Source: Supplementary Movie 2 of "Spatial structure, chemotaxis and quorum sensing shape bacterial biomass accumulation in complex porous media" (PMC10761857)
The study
The authors grow the gut bacterium Escherichia coli MG1655 in a PDMS microfluidic chip with irregular pores under constant flow, and test how pore structure, flow, chemotaxis and quorum sensing (through the secreted signal AI-2) affect where biomass builds up. The pore space is divided into dead-end pores (DEPs, cavities within a grain) and transmitting pores (TPs, the connected channels).

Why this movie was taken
It shows the ΔluxS mutant, which cannot make AI-2 but is still motile, as the comparison for a matching wild-type movie. Cells were first loaded throughout the chip, then sterile M9 medium with 5 mM glucose was perfused at 0.1 µL/min (mean flow about 20 µm/s) at 37 °C. Yellow over black is biomass signal computed from background-subtracted bright-field images, not fluorescence. Grey areas are the solid grains; red lines outline DEPs and cyan lines outline TPs. Single panel, one frame per hour, clock printed from 2 to 49 h. No scale bar; flow direction is not stated.

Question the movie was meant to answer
How does ΔluxS biomass change over time in the dead-end and transmitting pores?

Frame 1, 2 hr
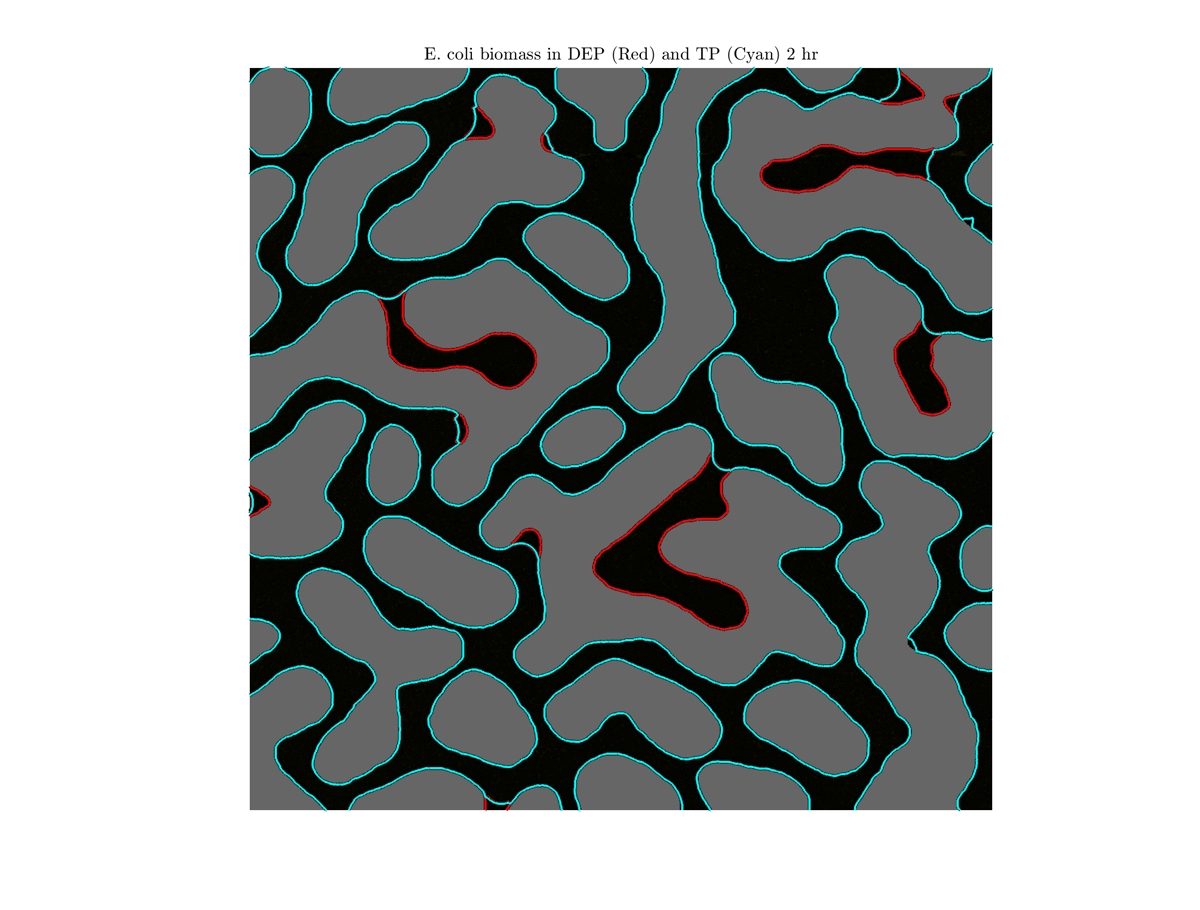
The system is a population of motile *E. coli* living in a model of porous ground, where flow decides what each cell experiences. In the transmitting pores, which wind between the grains, medium moves at about 20 µm/s on average, close to the swimming speed typical of *E. coli*; it renews glucose and oxygen but can carry cells and their secretions away. The dead-end pores, such as the bent cavity inside the large central grain, open at a single mouth, so glucose should enter mostly by diffusion while cells and secreted molecules are retained.

In other work, LuxS makes AI-2 as a by-product of methyl-group metabolism, and *E. coli* swims toward AI-2 through the Tsr receptor and LsrB, which promotes aggregation. The ΔluxS cells can still swim, and should still sense other attractants, but they cannot build that self-made gradient. The test is whether sheltered cavities still collect biomass without it.

At 2 h neither compartment holds appreciable biomass: dead-end and transmitting pores are almost uniformly empty of signal. Cells were loaded everywhere, so the survivors are probably too sparse to register, or were partly removed by background subtraction; an empty signal does not mean a sterile pore. Lag and washout of loosely held cells could both contribute.

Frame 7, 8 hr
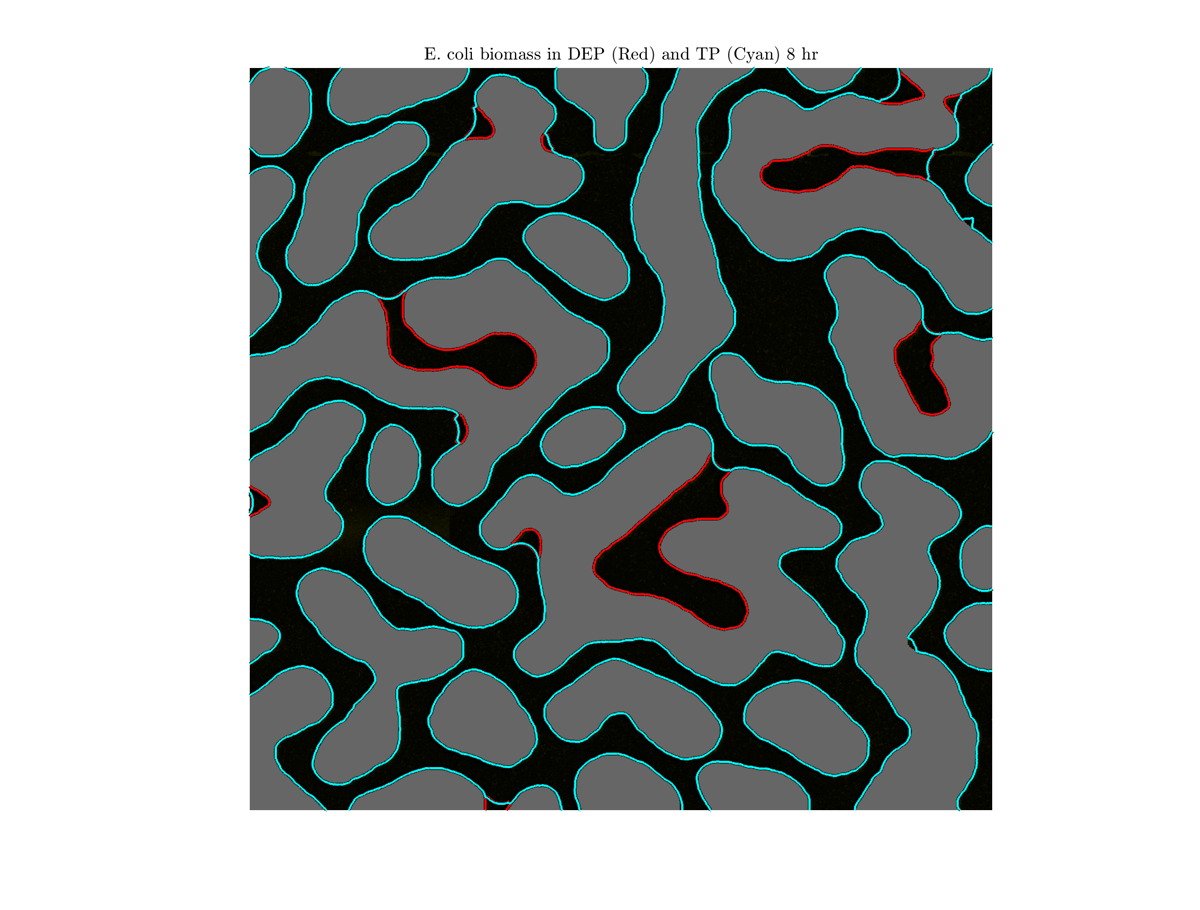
Neither compartment has built up detectable biomass by 8 h: the transmitting pores and the dead-end pores, including the bent cavity in the central grain, still carry almost no signal. The faint straight-edged bands in some channels follow image-tile borders and come and go within an hour, so they are not colonies.

Empty signal here means sparse cells rather than idle ones. In a companion phase-contrast movie of the same mutant, single cells are already present in both compartments at 1 h and multiply: by 7 h they are about twice as numerous in a cavity and more than three times as numerous in the adjoining channel. The cells in this field are probably also dividing below the detection limit of the bright-field signal, with the flow taking some daughters. A long lag is therefore unlikely.

That companion pattern is worth holding on to, because channels are at least as well stocked as the cavity. In the equivalent wild-type movie the cavity gains much faster than the channel over the same hours, as expected if AI-2 draws or holds swimmers there. The wild type's biomass movie is just as empty at 8 h, so missing AI-2 does not explain the quiet period itself.

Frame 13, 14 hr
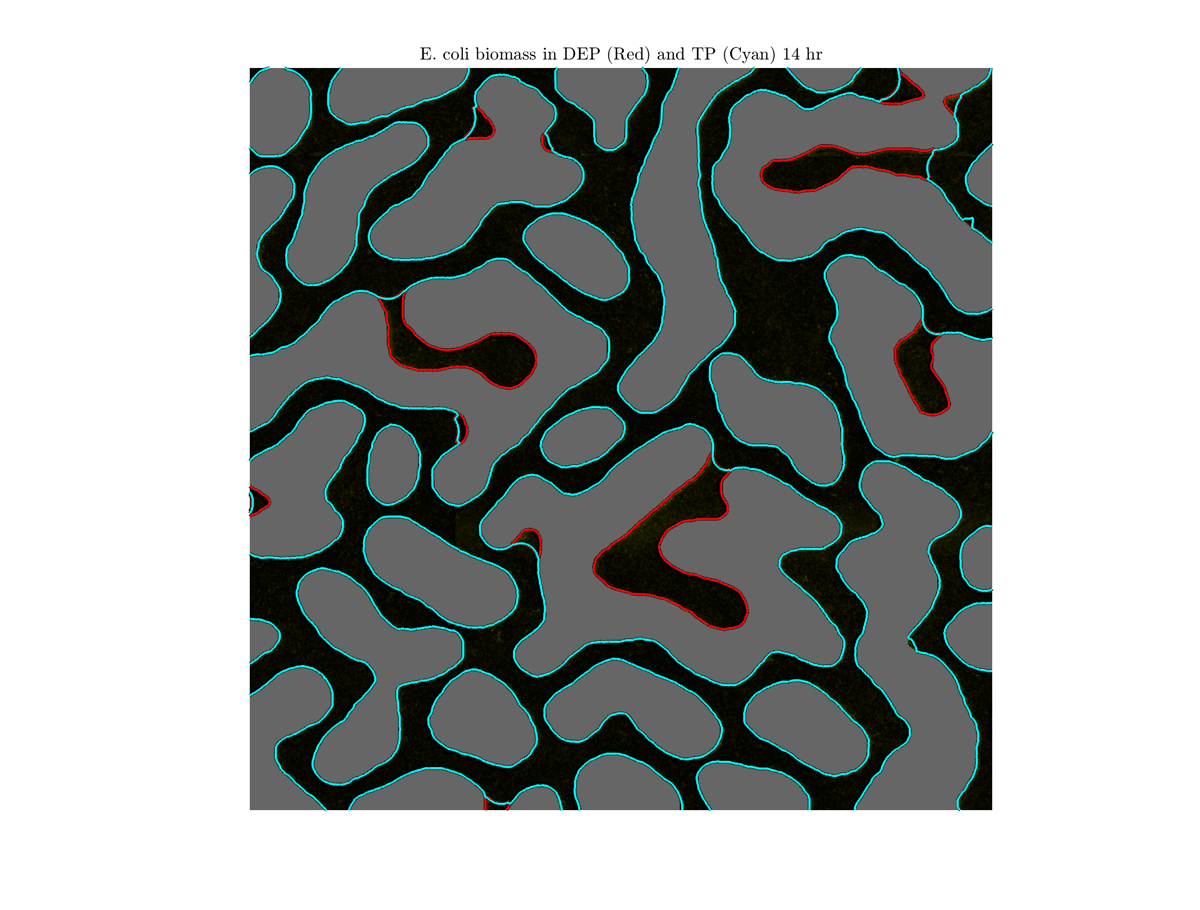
The ΔluxS population is crossing the detection limit, and the dead-end pores are beginning to lead. From about 12 h a faint, grainy biomass signal rises in both compartments almost equally; by 14 h the cavities outside the central grain are slightly stronger than the average channel, while no dense patch or wall-bound colony has formed. The brighter streak across the upper arm of the bent central cavity continues into the channels beside the grain and follows an image-tile border, as at 6, 9 and 10 h, so it is not a local gathering of cells.

Sparse cells, swimming or loosely attached, that are dividing faster than they are lost would give this thin, even rise. A lead in the cavities is what retention predicts, because daughters born there escape washout. Cells that gathered by chemotaxis or grew as clones should instead look clumped. A slow brightness drift in bright field could lift both compartments together, but it would not by itself favour the cavities, so growth is likely though the difference is still small.

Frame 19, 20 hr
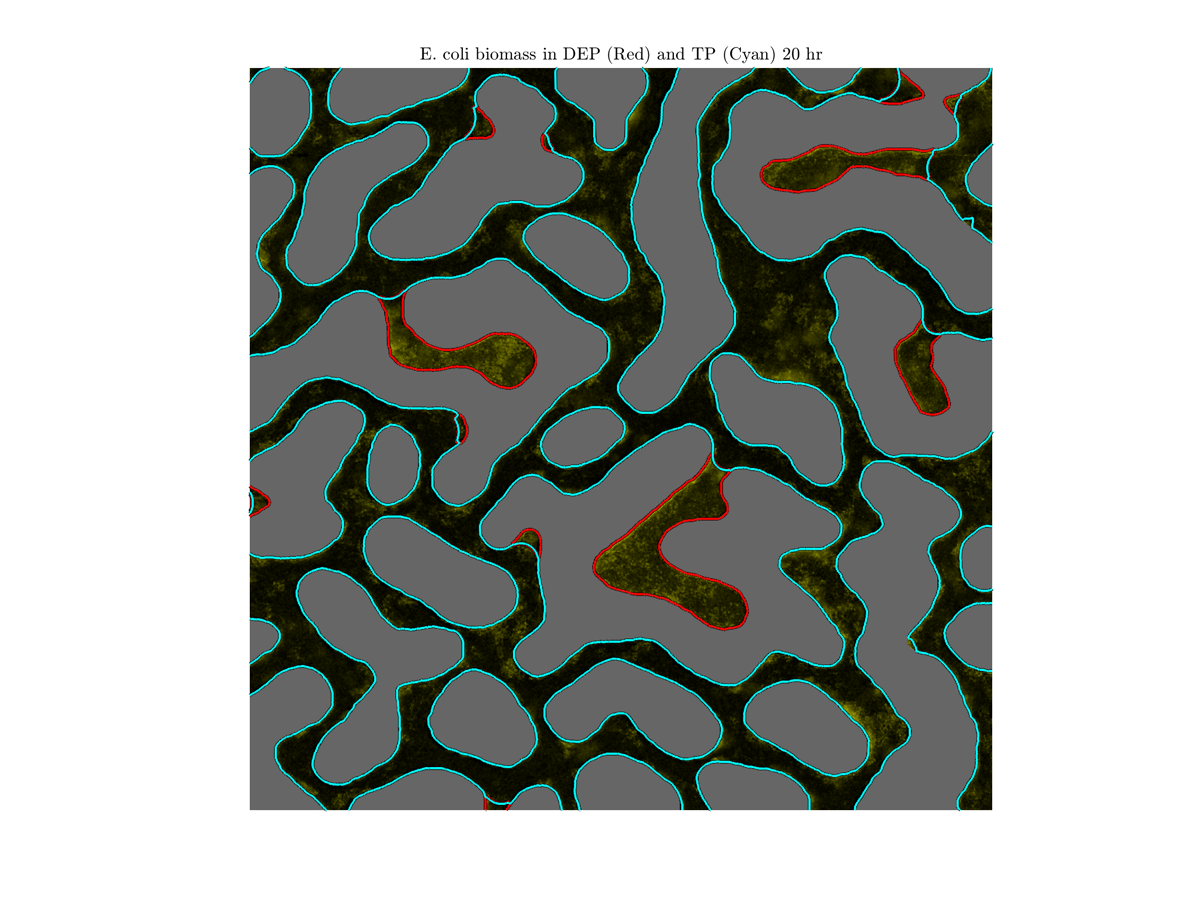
The ΔluxS population is now clearly growing, and the dead-end pores are holding more of the new biomass than most channels. The cavity signal roughly doubles between 14 and 17 h and nearly doubles again by 20 h, while the average channel stays at less than half the cavity level. Because the rise is strongest in the cavities and almost absent from the narrow channels, uniform brightness drift, left open at 14 h, cannot explain it.

The four large cavities fill along most of their length, including their closed ends, so glucose must be reaching cells there, probably by diffusion, while daughters escape washout. Their grainy pattern is still being rearranged from one hour to the next, so many residents are probably still moving. In the transmitting pores, cells instead form scattered clumps in the wide junction above the bent cavity, in recesses and along some grain edges, probably where flow is slow enough for attached cells to keep their offspring.

Early cavity accumulation therefore does not require self-made AI-2. Retained growth could suffice, though swimming toward other attractants may contribute. In the matching wild-type movie the cavities are no fuller at this hour, but the channels are much emptier.

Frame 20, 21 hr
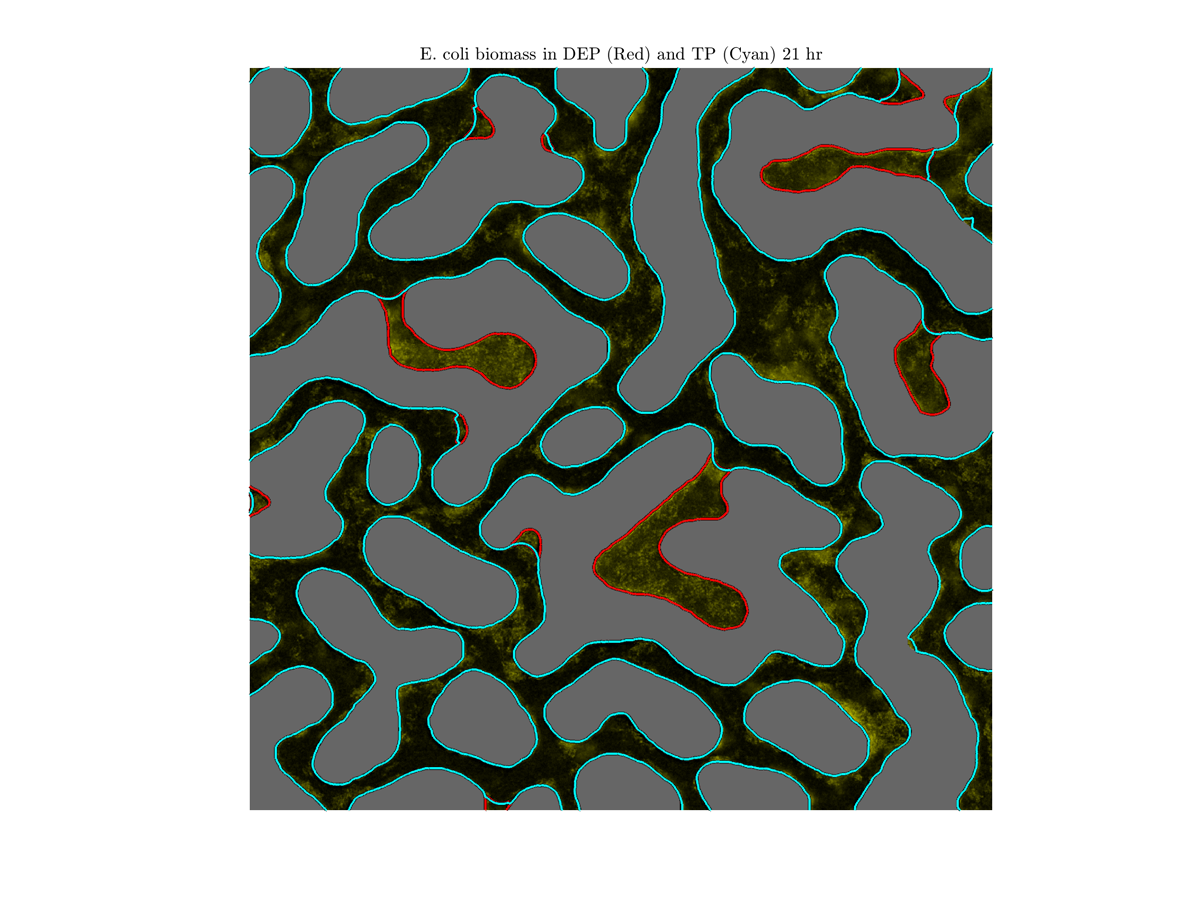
The ΔluxS cells are still accumulating in both habitats over this hour, but faster in the channels: mean signal rises by about a tenth in the large dead-end pores and by nearly a quarter in the transmitting pores. The clumps along the grain edge below the wide junction, in the recess beside the central grain and along the lower-right grain brighten without moving. Staying in place under flow suggests that these cells are attached and keeping some of their daughters, rather than drifting through. The narrow throats nearby stay nearly empty, probably because faster flow there removes cells or prevents attachment.

The bent cavity gains most at its mouth and also at its closed end, while its upper arm barely changes. A dense plug of cells at the mouth could reflect better glucose and oxygen supply from the channel, or cells caught as they swim in or out. Much of the fine grain inside the cavity is rearranged from the previous hour, more than in the channel clumps, so many cavity residents are probably not yet attached. The dead-end pores remain denser on average, but the patchy channel clumps now match or exceed them locally, so shelter is not the only route to accumulation.

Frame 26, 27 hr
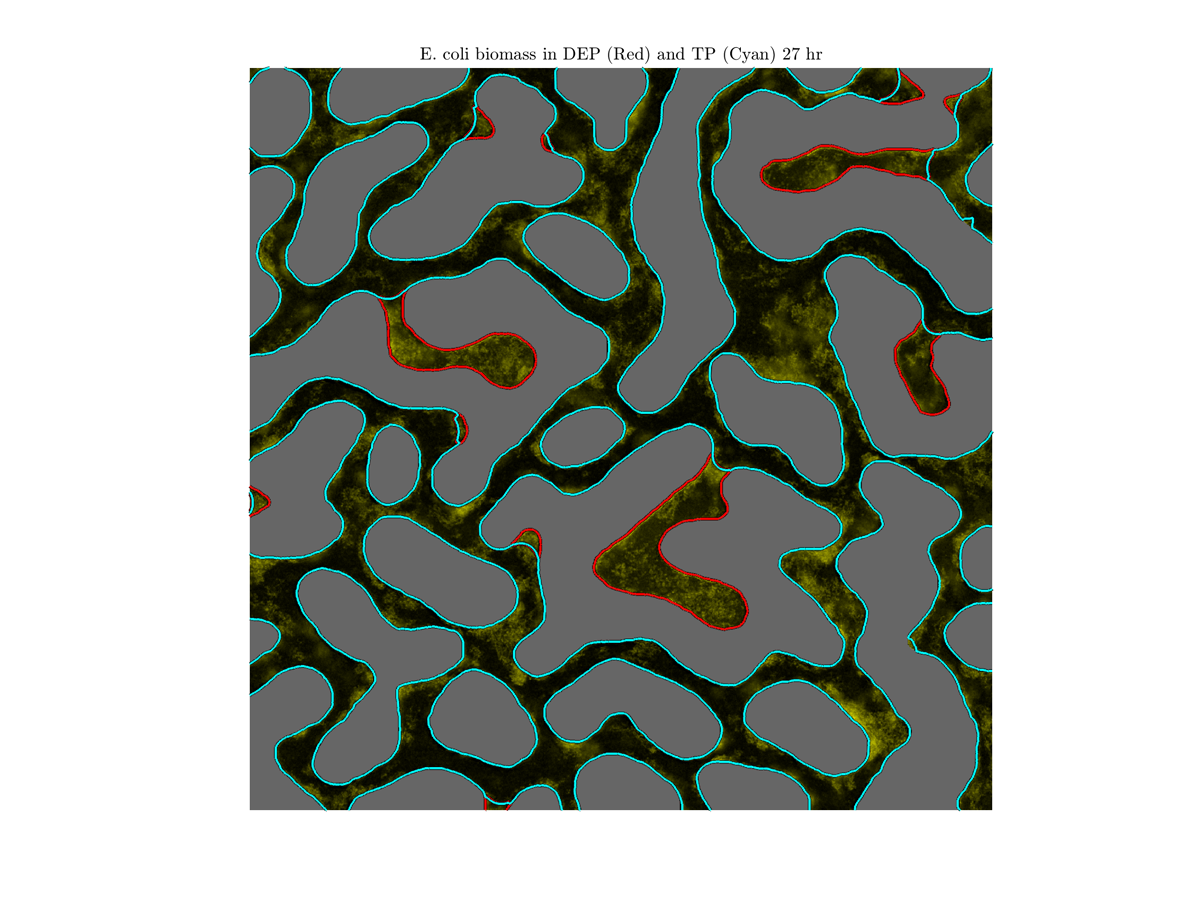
The ΔluxS population now gains mainly in the transmitting pores, while the dead-end pores have stopped filling on average and rearrange inside. Attached clumps in the recess beside the central grain and along the lower-right grain brighten by about a quarter in place, as does the wide junction, and the narrow throats stay nearly empty. Six hours bring only this modest gain, far less than unrestrained doubling would give, so most daughters are probably being shed into the flow or growth has slowed. Passing medium may let these clumps outgrow cavity residents by renewing glucose and oxygen.

The bent cavity ends with the same average biomass, but its mouth and closed end become clearly denser while the stretch between them thins to scattered patches. The club-shaped cavity likewise loses cells from its middle, and the two cavities nearer the right side become patchier. The grain inside all of them, still shifting at 21 h, is nearly fixed from hour to hour by 24 h. Swimmers are therefore probably settling into clumps and attaching, with gaps opening between them; nutrient limitation or cells leaving could add to the plateau. The matching wild type's cavities hold a similar amount at 27 h, so lost AI-2 has not yet limited what the cavities contain.

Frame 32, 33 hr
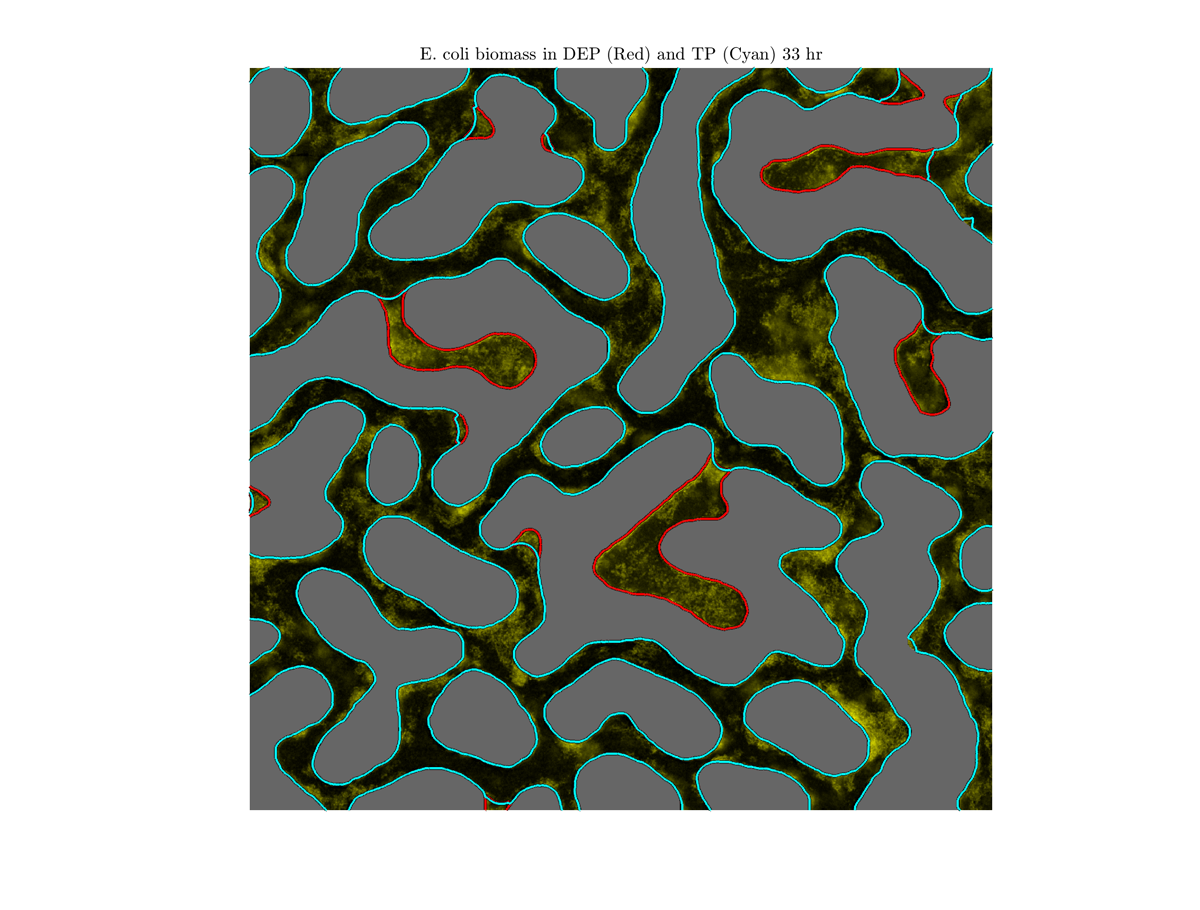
The ΔluxS population is growing again, slowly, in both compartments. Over six hours the transmitting pores gain about 15% and the dead-end pores about 10%, and the gain falls where biomass already was: the clumps in the wide junction, in the recess beside the central grain and along the lower-right grain keep their outlines, while the throats stay nearly empty. Passing medium should keep bringing glucose, so the clumps may still divide but lose most daughters to the flow; slow growth inside them would look the same.

The dead-end pores, which had stalled by 27 h, fill a little further. The two cavities nearer the right side no longer dim but recover, which argues against a continuing exodus of swimmers. In the bent cavity the dense mouth and closed end strengthen further, and the fine grain hardly changes from hour to hour, so many residents are settled and thicken in place, with growth probably limited by slow diffusive supply. A slow shift in image contrast could contribute to so even a gain. In the matching wild type the cavities hold about twice as much signal by 33 h and the channels less than half, so without AI-2 the cavities retain cells but do not keep concentrating them.

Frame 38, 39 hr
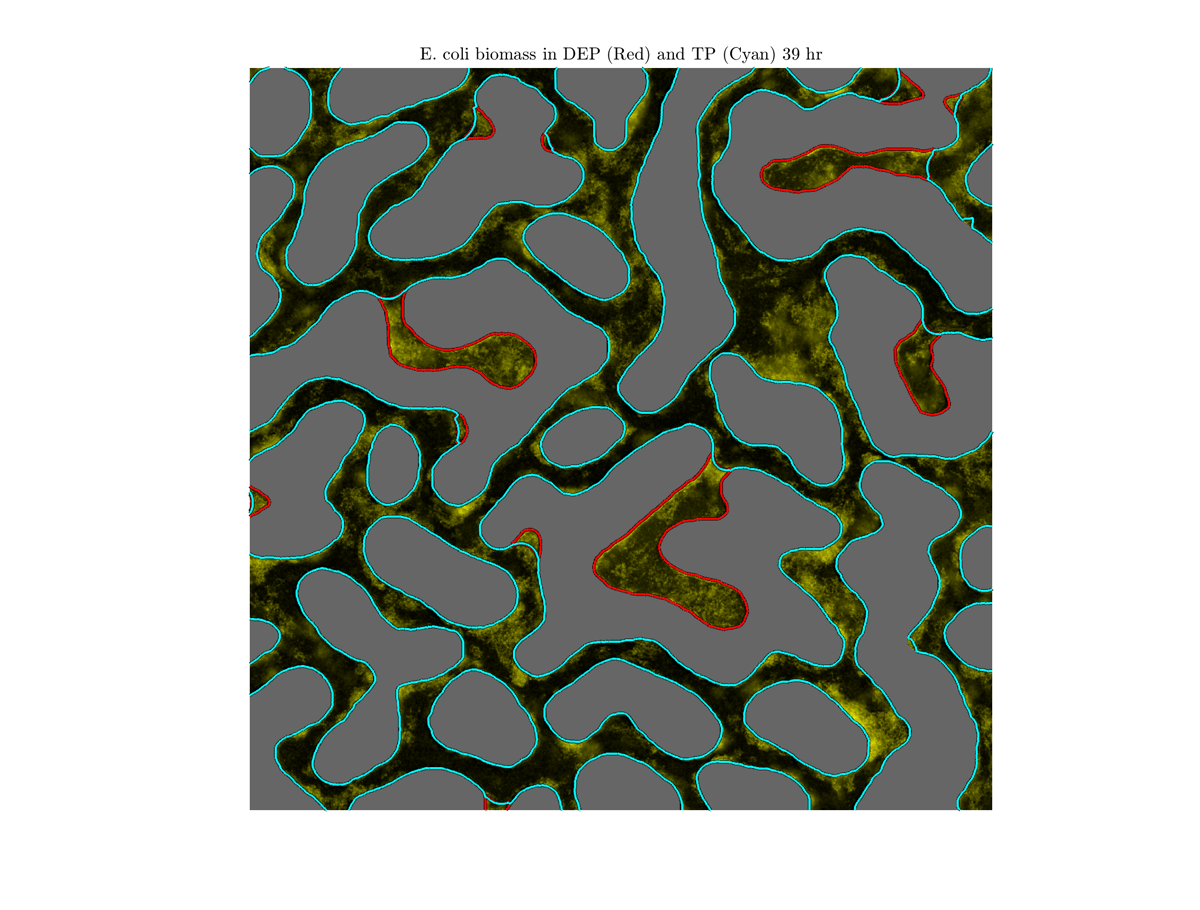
The ΔluxS population keeps thickening slowly in place: over six hours both compartments gain a little under a tenth. The clumps in the wide junction, in the recess beside the central grain and along the lower-right grain keep their outlines and nearly all their internal texture, and the throats stay nearly empty. The bent cavity likewise keeps its dense mouth and grainy interior while brightening throughout.

That persistence slightly weakens the idea of rapid division balanced by shedding. Several generations of turnover should rearrange the texture unless daughters leave only from the clump surface, so many attached cells are probably growing slowly. The signal may also overstate or hide growth, because it need not scale with cell number in dense patches, and a slow contrast shift would raise a fixed pattern in the same way. Without AI-2, no late recruitment into the cavities has appeared: channels and cavities gain at the same pace, and the densest channel clumps exceed the average cavity fill.

